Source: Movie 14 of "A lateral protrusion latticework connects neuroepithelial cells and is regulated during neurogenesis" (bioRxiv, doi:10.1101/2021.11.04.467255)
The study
The authors label scattered neuroepithelial cells in the chick embryonic spinal cord and film their apical endfeet (the cell ends at the neural tube lumen) to describe their protrusions, including "lateral protrusions" that extend sideways below the adherens junctions.

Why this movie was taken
It is part of the description of the cytoskeleton of lateral protrusions. Neural tubes were electroporated at stage HH10-12 and explants filmed en face, from the apical side, at HH17-18; no drug treatment is mentioned. EB3-sfGFP labels polymerizing microtubules (seen as comets); pm-mKate2 labels the plasma membrane. From the colours, the panels appear to be EB3-sfGFP (left, green), pm-mKate2 (middle, magenta) and merge (right); the frames carry no channel labels. Deconvolved maximum intensity projections, one image every 6 s; printed clock 00:00 to 02:00, read as min:s. About 21 distinct images, so many file frames are repeats. No scale bar is visible in the first and last frames.

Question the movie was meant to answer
Where is the EB3 signal relative to the cell membrane and its protrusions, and how, if at all, does it move over time?

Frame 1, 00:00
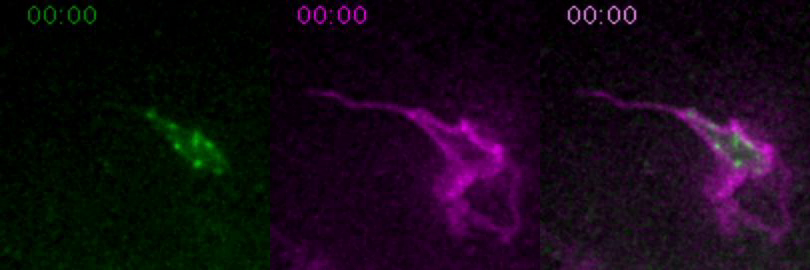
A neuroepithelial progenitor spans the wall of the neural tube, and its apical endfoot meets the lumen, held to its neighbours by a ring of adherens junctions. Just below those junctions, endfeet can send lateral protrusions between surrounding cells. Such extensions are often actin-driven, so the question is whether growing microtubules also enter them. EB3 binds the GTP-rich end of a growing microtubule and leaves as that stretch matures, so each spot marks polymerization, not the whole microtubule network.

This endfoot already has a long, thin membrane process, longer than the endfoot body it tapers from. Growing microtubule ends crowd the body as discrete EB3 spots, and some reach the tapered base of the process. Only faint EB3 signal continues into its proximal part, and none is clear toward the tip. Stable, non-growing microtubules there would be invisible to EB3. The spots lie mostly inside the membrane outline, as expected for cytoplasmic microtubules. The adjoining membrane loop, on the side away from the long process, has little EB3; it may be a thin protrusion of this cell or part of a neighbour carrying little EB3.

One projected frame cannot show growth direction, or whether any microtubule will enter the process.

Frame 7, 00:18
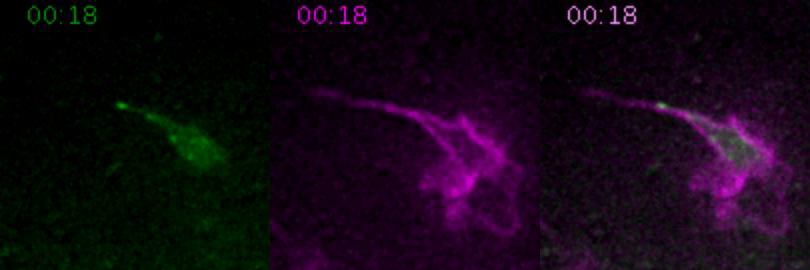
Microtubules are now growing out of the endfoot into the long process. The foremost EB3 spot moves from the tapered base at 00:00 a little further toward the tip in each image, and by 00:18 it sits as a compact comet about a quarter of the way along. EB3 rides growing plus ends, so this microtubule probably points plus-end-outward. At 6 s sampling, though, one comet handing over to another cannot be excluded. A fainter trail behind it may be trailing EB3 or further growing ends.

The process tip stays roughly in place, so this microtubule is growing into an existing process rather than visibly pushing it longer.

Meanwhile the membrane beside the body pushes out a new lobe, pointed at 00:12 and broader by 00:18, with no clear EB3 inside. That lobe formed without detectable microtubule growth and is probably actin-driven, though actin is not labelled here. EB3 spots within the body have become less distinct, perhaps partly through focus.

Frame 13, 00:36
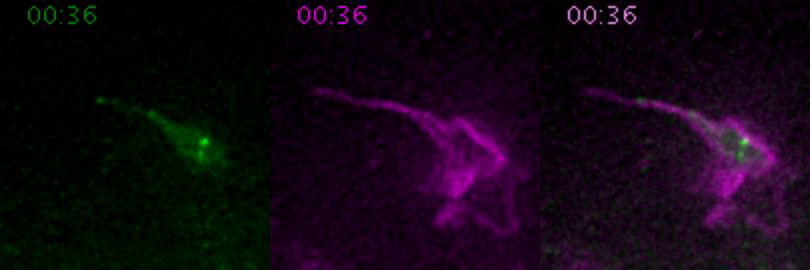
The leading microtubule end keeps growing outward, and its EB3 comet now sits a little under halfway along the process. Its advance is uneven, with a small step, a large one by 00:30, then another small one. That fits pausing and regrowth, or one growing end replacing another between images. The comet is dimmer at 00:36, so polymerization may be slowing, though a shift in focus could also dim it. The process tip still holds its position, again separating microtubule entry from elongation.

Behind it, EB3 remains along the tapered base without a clear second comet travelling outward. In the endfoot body, EB3 concentrates into bright foci, two by 00:36. These could be clustered growing ends or EB3 at the centrosome, which lies apically in these progenitors, but no centrosome marker is present.

The pointed side lobe has largely withdrawn, while a neighbouring membrane lobe changes from rounded to elongated. Neither contains clear EB3, so this fast remodelling still appears independent of detectable microtubule growth.

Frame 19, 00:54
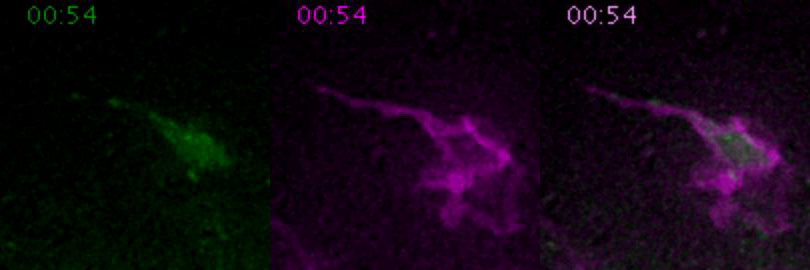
A microtubule is still growing outward in the process, and a second growing end now appears behind it. The leading EB3 comet takes short steps through 00:48. At 00:54 a faint spot lies roughly three-quarters of the way to the tip, probably the same comet after a longer step. A brighter spot about a third of the way out probably marks another microtubule entering or renewed growth on an existing one. The process does not lengthen, so microtubules are still filling an existing extension.

In the endfoot body, one bright EB3 focus keeps almost the same place from 00:36 to 00:42 while its partner disappears and a smaller one shows at the far edge. By 00:48 only weak foci remain in diffuse EB3. The partner behaves like a transient growing end. The focus that stayed could be several ends clustered together or the centrosome moving out of focus, and these images do not decide.

A pointed side protrusion re-extends by 00:42 and persists without clear EB3 along it. At 00:54 a faint EB3 spot reaches the membrane-rich region at its base, perhaps a microtubule approaching an already formed protrusion, although projection could superimpose different depths.

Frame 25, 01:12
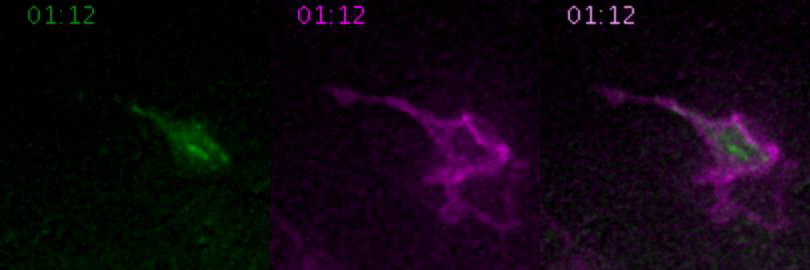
Microtubules keep entering the process one after another, while the process itself starts to draw back. The growing end that was about a third of the way out at 00:54 probably gives the brighter EB3 comet past midway at 01:00. It takes a shorter step by 01:06 and a shorter one still by 01:12, when it is barely detectable about two-thirds of the way out. Growth on this microtubule is probably slowing, though a dim comet may also be leaving focus. The faint comet ahead of it is gone by 01:00. A further EB3 spot at the tapered base at 01:06 sits inside the process at 01:12, so entry is repeated and outward.

The tip holds until 01:06, then draws back by about a tenth of the process length and swells at 01:12. Microtubule entry therefore does not ensure extension.

In the endfoot body, EB3 foci rearrange at every image: a bright pair near one membrane corner, then scattered spots, then a streak. The scattered spots and streak fit growing ends spreading through the endfoot. In this tissue such ends radiate from the centrosome of the primary cilium (PMC5653239), so the bright pair could lie close to it. The spot at the side protrusion's base is still there, a little displaced away from the pointed tip, at 01:00 and gone by 01:06, so entry into that protrusion remains unsupported.

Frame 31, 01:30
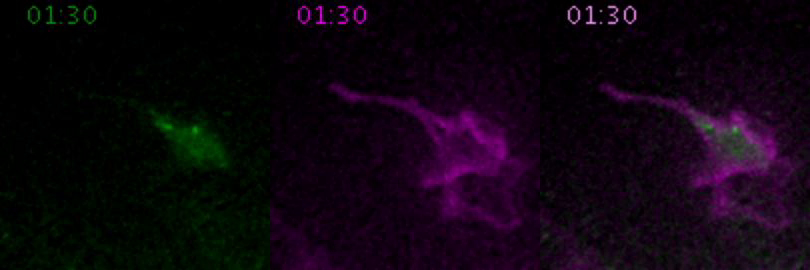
A microtubule grows outward past the middle of the process before its end is nearly lost from view. The EB3 comet that had just entered at 01:12 passes roughly two-fifths at 01:18 and three-fifths at 01:24, in two similar steps. At 01:30 only a faint streak, barely above background, lies further on. It is probably the same end, its EB3 dwindling as growth slows or the comet leaves focus. This is the clearest evidence so far that plus ends point toward the tip.

The faint comet ahead of it reaches almost to the tip by 01:18, lingers at 01:24, and is gone by 01:30, so growing ends can probably travel nearly the full length of the process.

The swollen tip becomes slimmer over these images and holds position, so the retraction seen at 01:12 pauses. Microtubule arrival brings no visible extension.

In the endfoot body, the streak breaks into scattered foci. By 01:30 bright EB3 sits at the process base, perhaps the next end to enter, and beneath a membrane corner. The pointed side protrusion persists without clear EB3.

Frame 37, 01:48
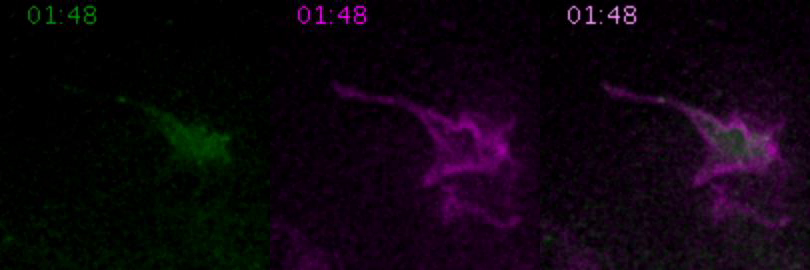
Two microtubules now grow outward in the process at once. The leading end, nearly lost at 01:30, is again a clear EB3 spot about three-quarters of the way out at 01:36, brightens near the tip at 01:42, and is faint just short of it by 01:48. From 01:24 to 01:36 it advanced less than in the single step before, and its last two steps shorten, so growth probably slows as it nears the tip membrane. The end poised at the base at 01:30 probably follows. It is not distinct at 01:36, but an EB3 comet lies about a quarter of the way out at 01:42 and a third by 01:48, again favouring plus-end-outward polarity. The tip does not advance even with a growing end close behind it; if anything it draws back slightly.

In the endfoot body, paired EB3 foci reach a membrane corner at 01:36 and vanish by 01:42, when one focus appears on the opposite side; by 01:48 EB3 is mostly diffuse.

At the corner opposite the process, the membrane raises a short stub at 01:36 without clear EB3 in it, and a thin spike extends from there by 01:48. In that same image an EB3 spot sits just behind the spike's base, so a growing microtubule end is already close as the spike forms. The pointed side protrusion straightens without clearly lengthening and still shows no comet.

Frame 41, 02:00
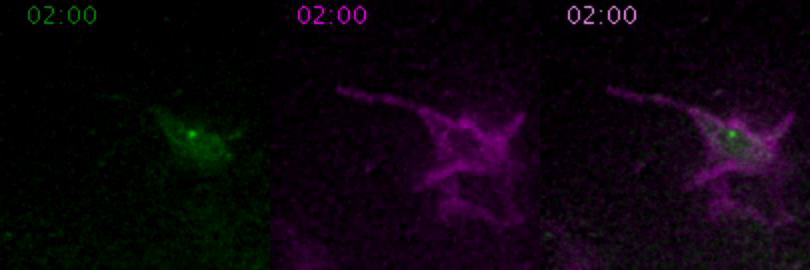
A microtubule probably grows into a new protrusion while the protrusion itself extends. The thin spike opposite the long process is clearly longer and thicker by 01:54, and the EB3 spot behind its base at 01:48 has moved outward to its base. By 02:00 the spike is only slightly longer and an EB3 streak lies in its proximal part, behind its tip. The microtubule end stays behind the spike's tip, so it is not pushing directly on the tip membrane. Actin probably drives the tip forward, but it is not labelled, and with EB3 at the base from the spike's first clear image the movie cannot say which started it. Three images and projected depth leave entry tentative. The pointed side protrusion lengthens by 01:54 and then thins or draws back at its tip, still without a clear comet.

In the long process, the leading end near the tip is gone by 01:54, probably because growth stopped. The follower dims as it creeps from a third toward midway, with only a faint streak left at 02:00. The tip holds, then draws back slightly, so repeated outward microtubule growth over these two minutes never visibly lengthened the process.

In the endfoot body, one intense EB3 focus appears within 6 s at 02:00, in the same part of the endfoot as several earlier bright foci. That recurrence would fit the centrosome, from which endfoot microtubules radiate in this tissue (PMC5653239), coming back into focus; clustered growing ends could look the same, and a single image cannot decide.

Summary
A neuroepithelial progenitor's apical endfoot carries a long, thin membrane process, into which microtubules repeatedly grow from the cell body. At 00:00 EB3, which marks growing microtubule plus ends, crowds the body and tapered base. A first comet moves a quarter of the way out by 00:18 and nearly halfway by 00:36. Further ends enter: one probably reaches near the tip around 01:18, another travels from just inside the process at 01:12 to near the tip by 01:42, though nearly lost from view at 01:30, and a follower fades before midway by 02:00. The process never visibly lengthens. Its tip holds for the first minute, draws back by about a tenth of the process length and swells at 01:12, then creeps back, leaving the process roughly a fifth shorter than at the start.

Elsewhere, membrane lobes and a pointed side protrusion remodel within seconds without clear EB3 inside, probably through actin, which is not labelled here. A membrane stub at 01:36 precedes a new spike at 01:48. EB3 already sits at the spike's base then, and lies in its proximal part by 02:00, behind its tip. Microtubules thus invade an existing process, and may accompany a new one as it extends.

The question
EB3 lies mainly within the membrane outline of the endfoot, as changing foci and diffuse signal, and enters the long process as discrete comets. These move from base toward tip, so microtubule growth is mostly plus-end-outward; no clear comet returns. The best evidence is 01:12 to 01:24 and its probable continuation to 01:42, supported by 00:00 to 00:36. The side protrusion lacks clear comets, and entry into the new spike from 01:48 to 02:00 is probable but rests on three images.

The movie answers clearly for this one process, but only partly for protrusions in general. Sampling every 6 s leaves comet identity uncertain, projection hides depth, EB3 misses non-growing microtubules, and no junction marker shows that the process is subapical.

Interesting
1. Comets reach near the tip without extending it, and the process shortens overall. Microtubules may deliver cargo or stabilize the process rather than push it. The lack of elongation is clear here; the function is a guess. Acute nocodazole, compared with actin inhibition, while measuring length and lifetime would test it.

2. The long process and probably the new spike receive microtubule growth, while the pointed side protrusion persists from 00:42 without a clear comet. Protrusions may differ in width, age or actin organization, or EB3 there may be too faint to see. The spike suggests that age alone is not the answer. Confidence is moderate. Faster volumetric imaging of EB3 with an actin reporter and a whole-microtubule label, following protrusions from birth, could distinguish these and show whether membrane or microtubule comes first.

3. An intense EB3 focus appears in the endfoot body within 6 s at 02:00, in the same region as several of the brightest earlier foci. In chick endfeet, EB3 comets radiate from the centrosome of the primary cilium (PMC5653239), so the recurrence could mark the centrosome passing in and out of focus; clustered ends or bursts of growth are alternatives. Confidence in any one is low. A centrosome marker and longer imaging would decide.

